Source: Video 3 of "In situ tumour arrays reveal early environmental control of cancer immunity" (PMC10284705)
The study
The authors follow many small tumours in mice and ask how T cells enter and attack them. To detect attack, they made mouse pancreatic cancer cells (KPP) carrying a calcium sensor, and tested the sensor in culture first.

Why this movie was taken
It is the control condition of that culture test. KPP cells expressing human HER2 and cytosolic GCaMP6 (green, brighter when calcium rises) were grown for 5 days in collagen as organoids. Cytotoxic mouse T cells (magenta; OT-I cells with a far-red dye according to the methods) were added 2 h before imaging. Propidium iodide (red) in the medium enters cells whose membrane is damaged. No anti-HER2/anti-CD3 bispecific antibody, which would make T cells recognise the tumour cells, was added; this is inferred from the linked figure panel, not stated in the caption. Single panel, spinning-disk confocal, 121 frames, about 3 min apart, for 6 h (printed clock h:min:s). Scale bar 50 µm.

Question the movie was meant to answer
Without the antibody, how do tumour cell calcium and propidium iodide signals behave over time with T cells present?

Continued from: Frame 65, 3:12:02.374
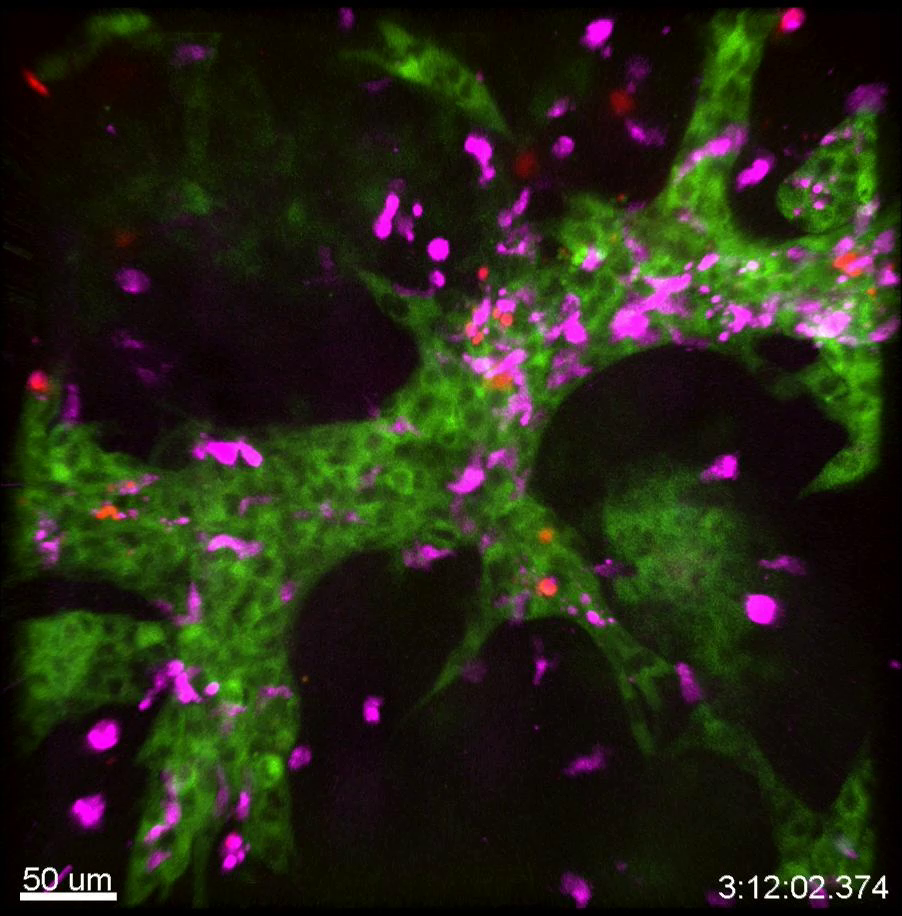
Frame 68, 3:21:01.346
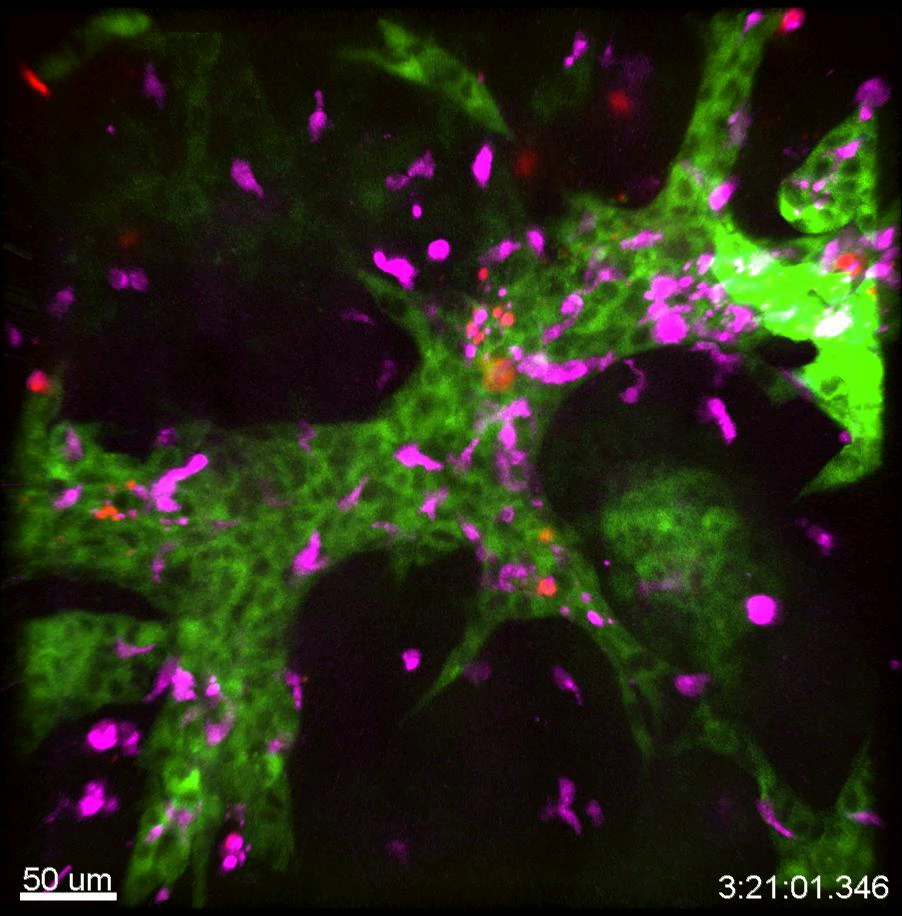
The tumour cells produce their largest calcium event yet, at the outer end of the right arm. From baseline at 3:18, GCaMP6 becomes intensely bright by 3:21 across a continuous stretch over 100 µm long, from the base of the upward branch into the downward spur. Such spread within one 3-minute step fits a wave passed from cell to cell. Cells along the facing edge of the neighbouring lobe brighten too, across a visible gap, which favours released ATP over gap junctions alone, unless the two join out of plane.

T cells overlap part of the active stretch, so one may have triggered it, but the densest T cell cluster lies just outside its sharp border, over tumour cells still near baseline. Crowding therefore does not predict which cells respond. The old propidium iodide-positive bodies there persist, with no clear new uptake, though it is too early to exclude damage.

The T cells strung along the connecting cord still change shape and place, supporting traffic rather than stable synapses. In the collagen above the left cord, the round T cell that was elongating at 3:12 is two adjoining bodies by 3:15, so T cells are still dividing here, again away from the tumour.

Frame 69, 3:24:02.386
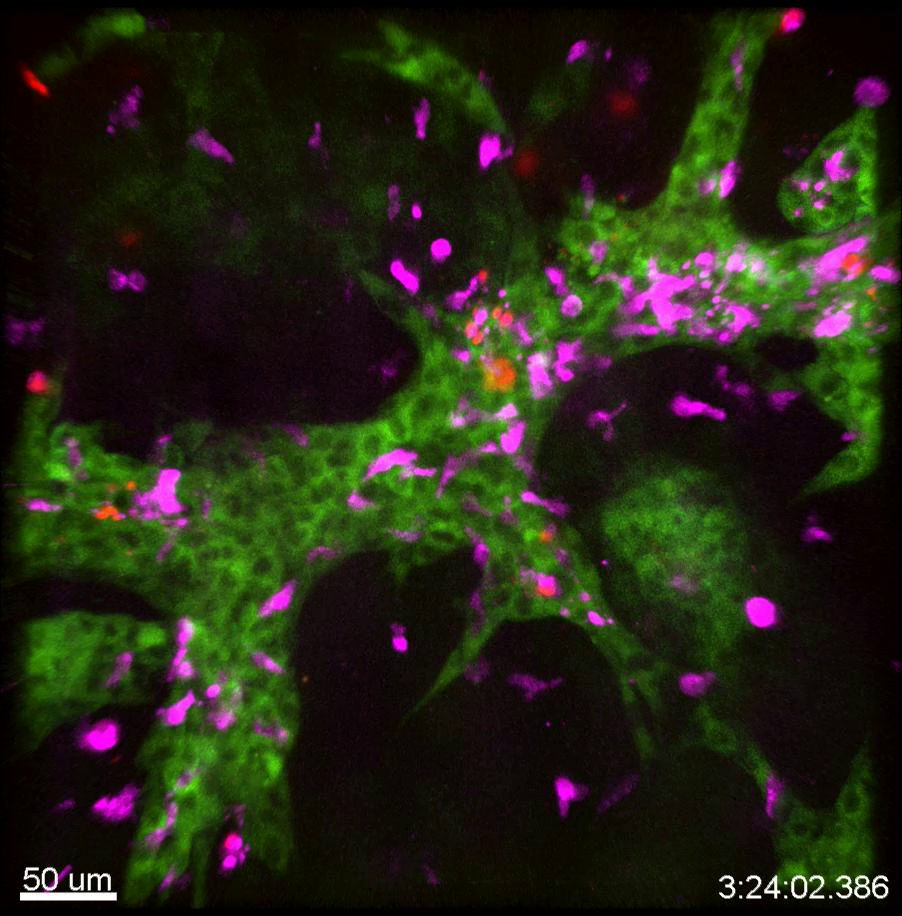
The tumour cells of the outer right arm end their largest calcium event as fast as it began: GCaMP6, at baseline at 3:18 and intense at 3:21, is near baseline by 3:24 along almost the whole stretch, including the facing edge of the neighbouring lobe. The whole event therefore lasted under about 6 minutes. Near-joint recovery fits a brief shared signal, such as ATP that is released and then degraded, with calcium pumped back into stores or out of the cells.

The recovered cells again show dark nuclei in sensor-filled cytoplasm and no clear new propidium iodide, arguing against lysis, although later uptake remains possible. One T cell at the root of the downward spur stays almost in place while calcium falls around it, so continued contact does not sustain the signal.

In the dense cluster next door, T cells still change shape over tumour cells near baseline. The small, rounded dye-positive bodies among them may be T cell fragments, or parts of cells crossing the focal plane.

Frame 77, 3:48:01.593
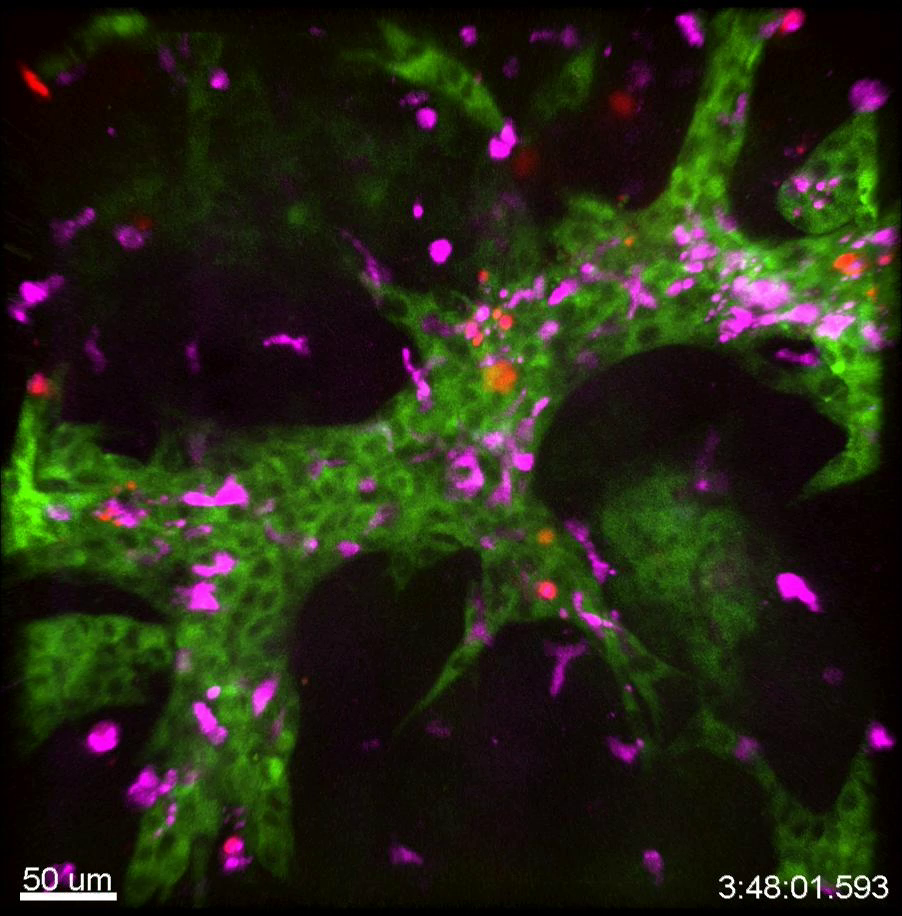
The tumour cells start another shared calcium event at the far end of the left cord. GCaMP6, near baseline there at 3:45, is bright by 3:48 over roughly 75 µm, up into the side projection, and may extend out of view. Local cell-to-cell spread again seems likely. One faint T cell overlaps the patch, but those farther along the cord lie over cells at baseline. The propidium iodide-positive body by the projection's tip predates the event.

In the rounded lobe, a small GCaMP6 flare beside an arriving T cell at 3:36 is gone by 3:39 while that T cell remains. Contact may have triggered it, but did not sustain it.

About 24 minutes after its large event, the outer right arm is intact, with no clear new propidium iodide, further weakening delayed lysis.

The rounded T cell in the collagen right of the organoid loses its round shape by 3:33 and crawls on as a single cell, so its rounding was a reversible pause rather than division or death. The dense T cell cluster keeps rearranging and shifts outward along the arm.

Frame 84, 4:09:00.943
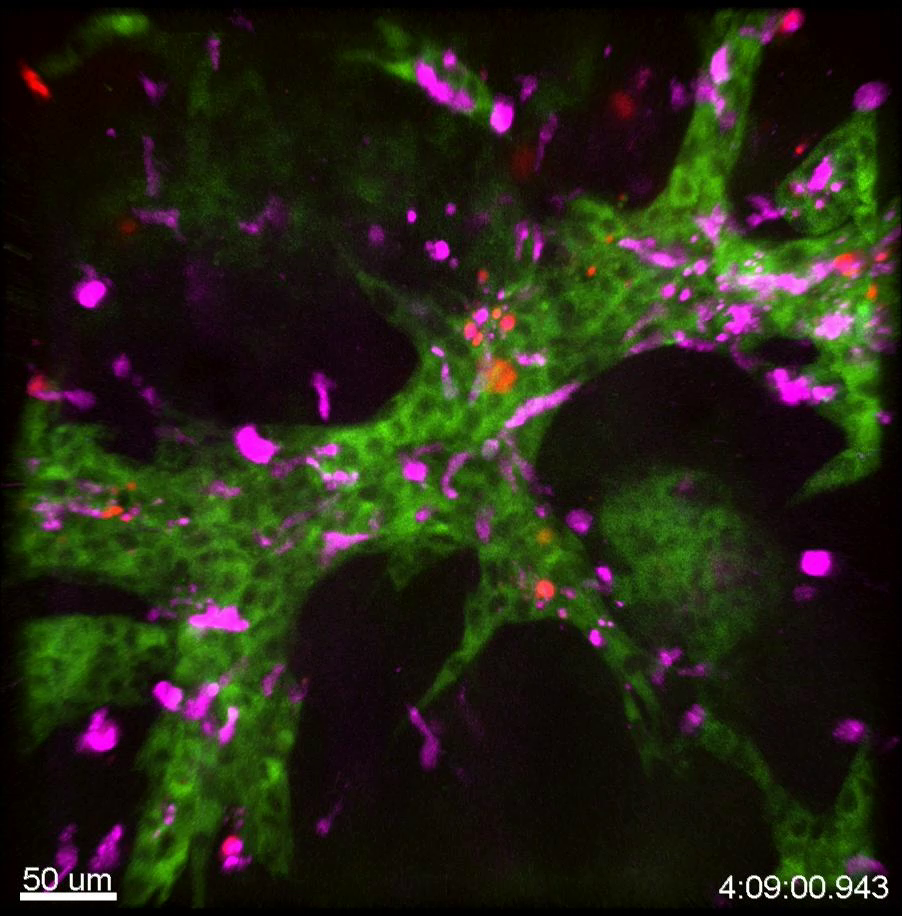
The tumour cells of the left cord switch off their shared calcium event within one 3-minute step, and no comparably large event follows in the frames up to 4:09. GCaMP6 is near baseline by 3:51, including in the side projection. Twenty-one minutes after the peak, these cells still hold sensor around dark nuclei, and the propidium iodide spots there are the old ones. This again fits calcium released and pumped back, without lysis.

T cell contact continues during this quiet period. T cells gather and re-sort in the lower left branch, and from about 4:00 one or more lie along the isolated spindle, yet neither site shows a broad calcium rise. A small round dye-positive body in that branch stays put throughout while motile T cells brush past it; it is probably a T cell fragment or a stalled cell.

Two tiny propidium iodide spots persist in the upper right cord, one visible from the start of this interval and the other from 3:54. Both are smaller than a tumour nucleus, so debris or cell fragments are likelier than a newly dying tumour cell.

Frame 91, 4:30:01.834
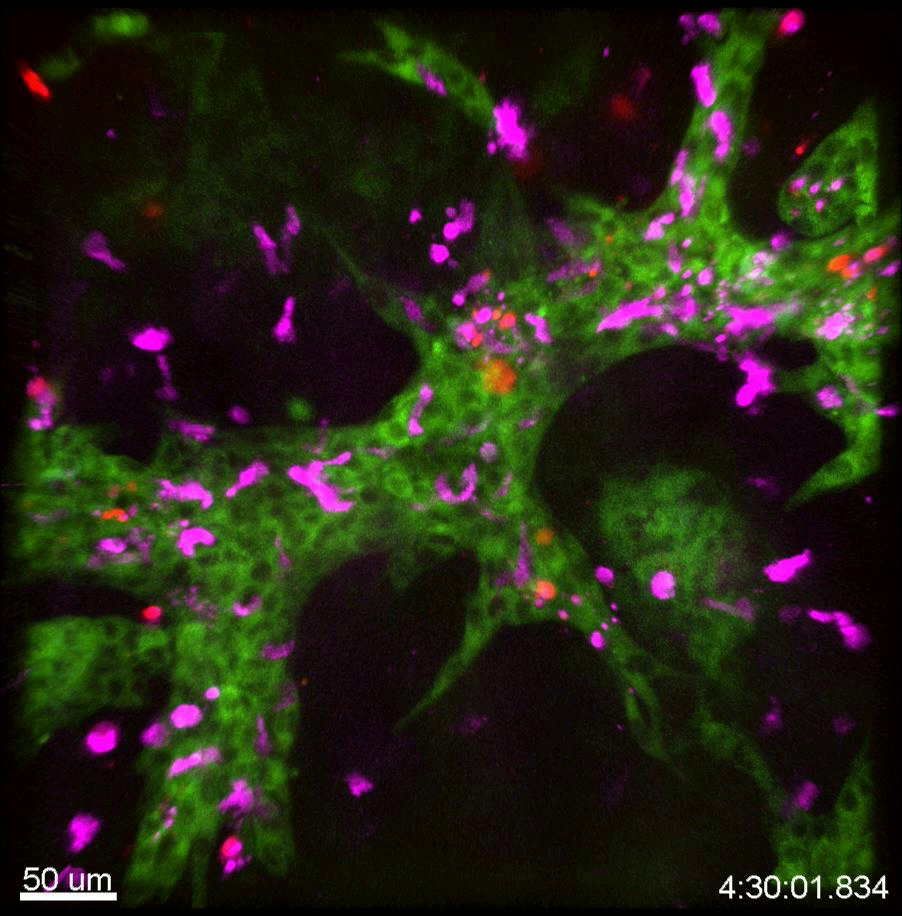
The tumour cells stay calcium-quiet at organoid scale for another 21 minutes, while T cell traffic continues. No broad GCaMP6 rise appears; a few cells in the crowded right arm look brighter at 4:15, and a patch about 20 µm across fires in the lower central branch at 4:21 and resets by 4:24. So dense T cell presence does not set the rate of the large events.

Two longer contacts make this point. A bulky T cell on the upper edge of the left cord stays nearly in place until 4:24, then stretches and crawls off with several protrusions by 4:30. Another rounds up over the central right lobe from about 4:18 and remains. Tumour cells beside both hold baseline GCaMP6. The rounded T cell in the collagen farther right is elongated by 4:30; division is possible but unclear.

A new propidium iodide-positive body forms in the gap below the left cord. A dim dye-positive T cell body without GCaMP6 sits at that spot from 4:09 to 4:15, propidium iodide enters it at 4:18, and it stays fixed and bright to 4:30. This is a T cell dying in view, so not every new death signal marks a tumour cell.

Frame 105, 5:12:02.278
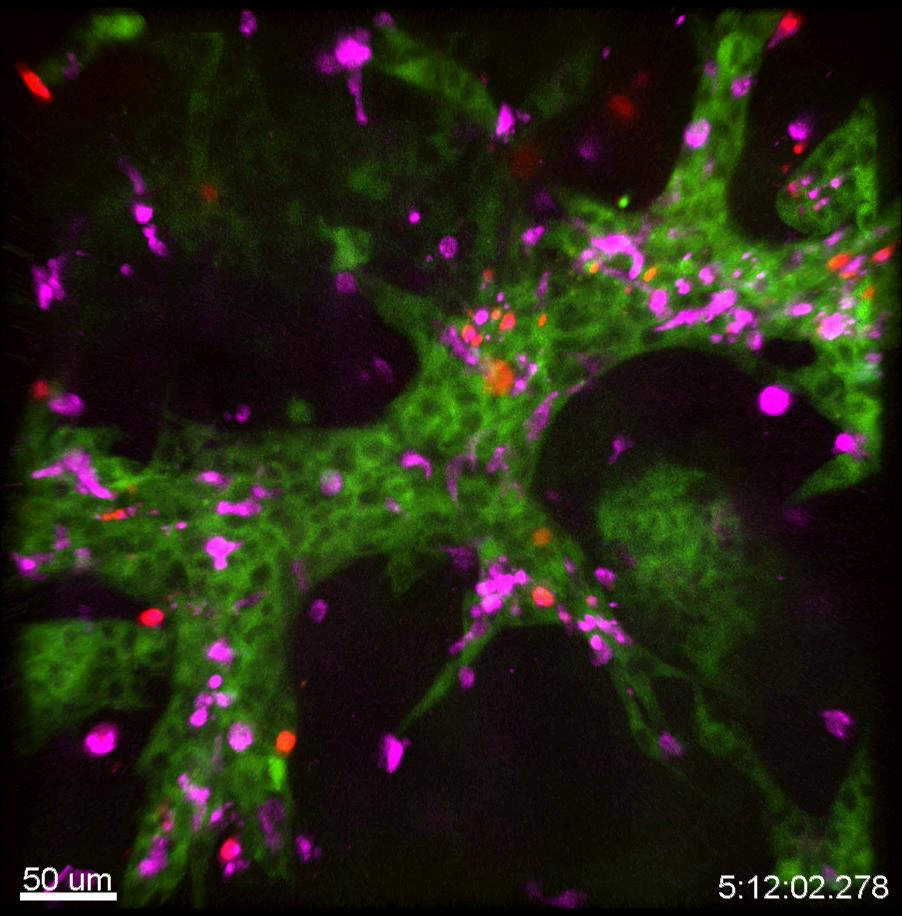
A tumour cell, or a rounded piece of one, now appears to lose its membrane. At the inner edge of the lower left branch, a small round body filled with baseline GCaMP6 has sat for at least half an hour; it dims at 4:30, and by 4:33 propidium iodide fills it while the sensor is lost. A T cell crawls past within about 10 µm at 4:30, but no stable contact or preceding calcium flare is seen. The GCaMP6-bright body just below is not new: it has been bright there since the start, so it probably holds more sensor rather than failing to clear calcium.

Other cells still signal and recover. A cell around that bright body flares at 4:54, and groups of cells in the central cord, 30 to 45 µm long, fire at 5:00 and 5:09; each resets within one step, with motile T cells nearby. By 5:12 a tumour cell at the tip of the upper left projection brightens.

In the crowded right arm, small propidium iodide spots become more numerous and a GCaMP6-positive dot lies at the edge. Where the lower central branch forks, a bulky T cell mass breaks into small round bodies by 5:12, probably dying T cells. The rounded T cell over the central right lobe is gone by 5:12, leaving intact cells.

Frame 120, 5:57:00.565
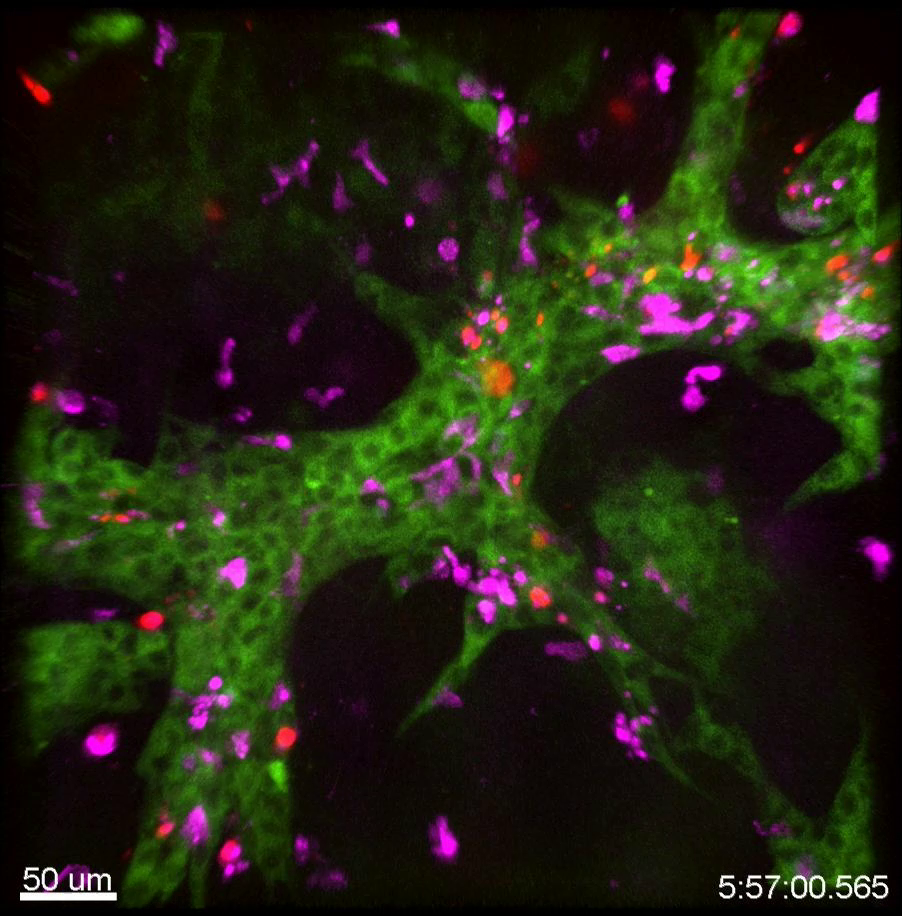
The tumour fires another large shared calcium event and a little more death builds up where T cells are densest. At 5:15 GCaMP6 becomes intensely bright over about 45 by 65 µm at the root of the right arm's downward spur, part of the region that fired at 3:21, and is back at baseline by 5:18. The cells there remain intact without clear new propidium iodide, so the same tissue can signal repeatedly and survive.

At the base of the upward branch a different fate appears. A small, round GCaMP6-bright body, with tiny dye-positive bodies against it, loses its signal at 5:18 as propidium iodide enters, and becomes a larger irregular positive body that persists to 5:57. Its sensor makes it probably tumour-derived; raised calcium may have preceded rupture, but contact does not establish killing. Smaller spots appear in the central cord by 5:48 and strengthen in the lower left branch.

The long-standing GCaMP6-bright body in that branch stays unchanged and propidium iodide-negative. The cell in the upper left projection is dim by 5:15, so its signal was transient.

Contact remains mostly harmless: a T cell sits on the upward branch for over 30 minutes and is gone by 5:48, leaving intact cells at baseline. The rounded T cell in the collagen resumes shape change by 5:42; a second beside it makes division uncertain.

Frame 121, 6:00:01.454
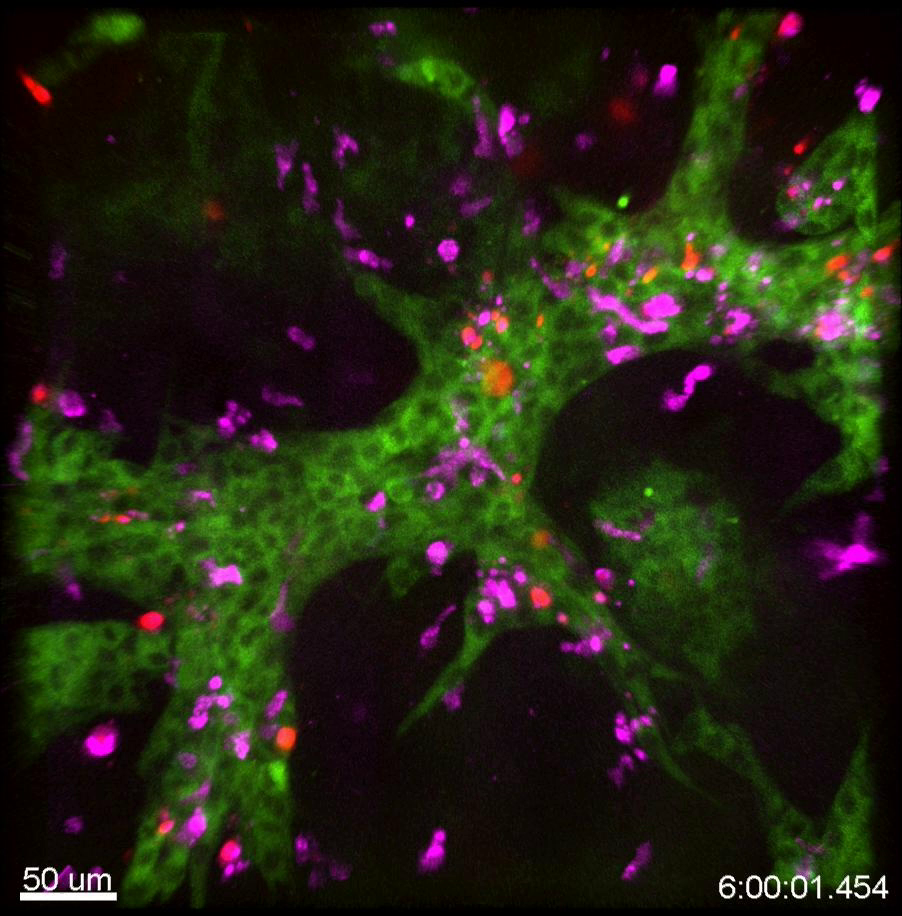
The T cells end the six hours still searching rather than committing. In the crowded right arm, a bulky T cell mass resolves into a stretched cell and a rounder one. The formerly rounded T cell under that arm is now drawn out and crawling, and another, which came in from the edge of the field, extends several broad protrusions.

Tumour cells under the T cells mostly hold baseline GCaMP6. One tumour cell in the isolated spindle brightens modestly; the T cell lying there at 5:57 has moved off, so the contact was brief and any causal link is uncertain. No new propidium iodide-positive tumour cell is evident, and the bodies at the base of the upward branch and in the lower left branch persist.

Overall, this movie shows short calcium events, some shared by many cells, that mostly resolve without membrane rupture, plus sparse late death that includes T cells and at least two sensor-filled, probably tumour-derived bodies. If the antibody was absent, this is the background against which antibody-driven killing must be judged: a calcium rise alone does not prove attack.

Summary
KPP tumour cells form cohesive, branched cords in collagen. Cytosolic GCaMP6 reports their calcium, and propidium iodide marks membrane failure. T cells had reached the cords by the first frame and crawled over and through them for six hours. Most changed shape and place within each 3-minute step: the area they occupied overlapped only about a third from frame to frame. Some paused or rounded up, and two in the collagen divided, at 2:12 and 3:15.

Tumour calcium flickered in single cells, most often in the first half hour, and rose in patches throughout: 0:42, 0:54 (the whole upward branch), 2:03, 2:15, 2:42 (two sites), 3:21 (over 100 µm long), 3:48, 5:00, 5:09 and 5:15. Each patch was largely back at baseline one step later, probably through pumping into stores and out of the cells, and the cells stayed intact without clear new propidium iodide.

T cells crowded the right arm and central cord from about 3:00. Propidium iodide spots increased slowly, most clearly from 4:18, about threefold in area by the end. The cords survived.

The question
The movie answers it partly. Tumour calcium stays mostly at baseline, broken by brief local or shared rises that recover within minutes (0:42 to 0:45, 2:42 to 2:45, 3:21 to 3:24, 3:48 to 3:51, 5:15 to 5:18). T cell contact neither reliably triggers nor sustains them. Propidium iodide begins in a few bodies and rises modestly by 6:00, without widespread tumour lysis.

The antibody-treated companion movie (Supplementary Video 4) differs sharply: propidium iodide area rises about 30-fold in under 5 hours and T cells move less, with about two thirds overlap between frames. Broad calcium rises also occur without antibody, so propidium iodide and T cell arrest separate these two movies more clearly than a flash alone. These are single movies with unknown display scaling.

Rare tumour killing is not excluded: two sensor-filled bodies took up propidium iodide at 4:33 and 5:18. Perforin calcium signals lasted a median of 30 seconds in another co-culture [PMC8410835], so 3-minute sampling would miss most. Without a tumour-only culture, the movie cannot show whether T cells affect these signals.

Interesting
1. Tumour cells share calcium rises across many neighbours, at 3:21 even across a visible gap, and part of that region fires again at 5:15. Released ATP could carry the signal, alone or with gap junctions. The shared rise is clear; the mechanism is a guess. Apyrase or P2 receptor blockers, gap junction inhibitors, faster imaging and T cell-free organoids would test it.

2. The late death is mixed. A dye-positive T cell body becomes propidium iodide-positive at 4:18, and a T cell mass breaks into round bodies in the lower central branch by 5:12, which could reflect cytokine withdrawal or culture stress. The bodies at 4:33 and 5:18 held GCaMP6 first, so they are probably tumour-derived. Confidence is moderate. A nuclear tumour label, a caspase reporter and added IL-2 would test this.

3. The thin tips of the lower central branch reach farther into the collagen at 6:00 than at 0:00, by roughly 20 to 45 µm, while the central dead cell barely moves. This suggests continuing invasion despite T cells. Confidence is moderate, because focus may contribute. Three-dimensional stacks and protease or myosin inhibitors would test it.

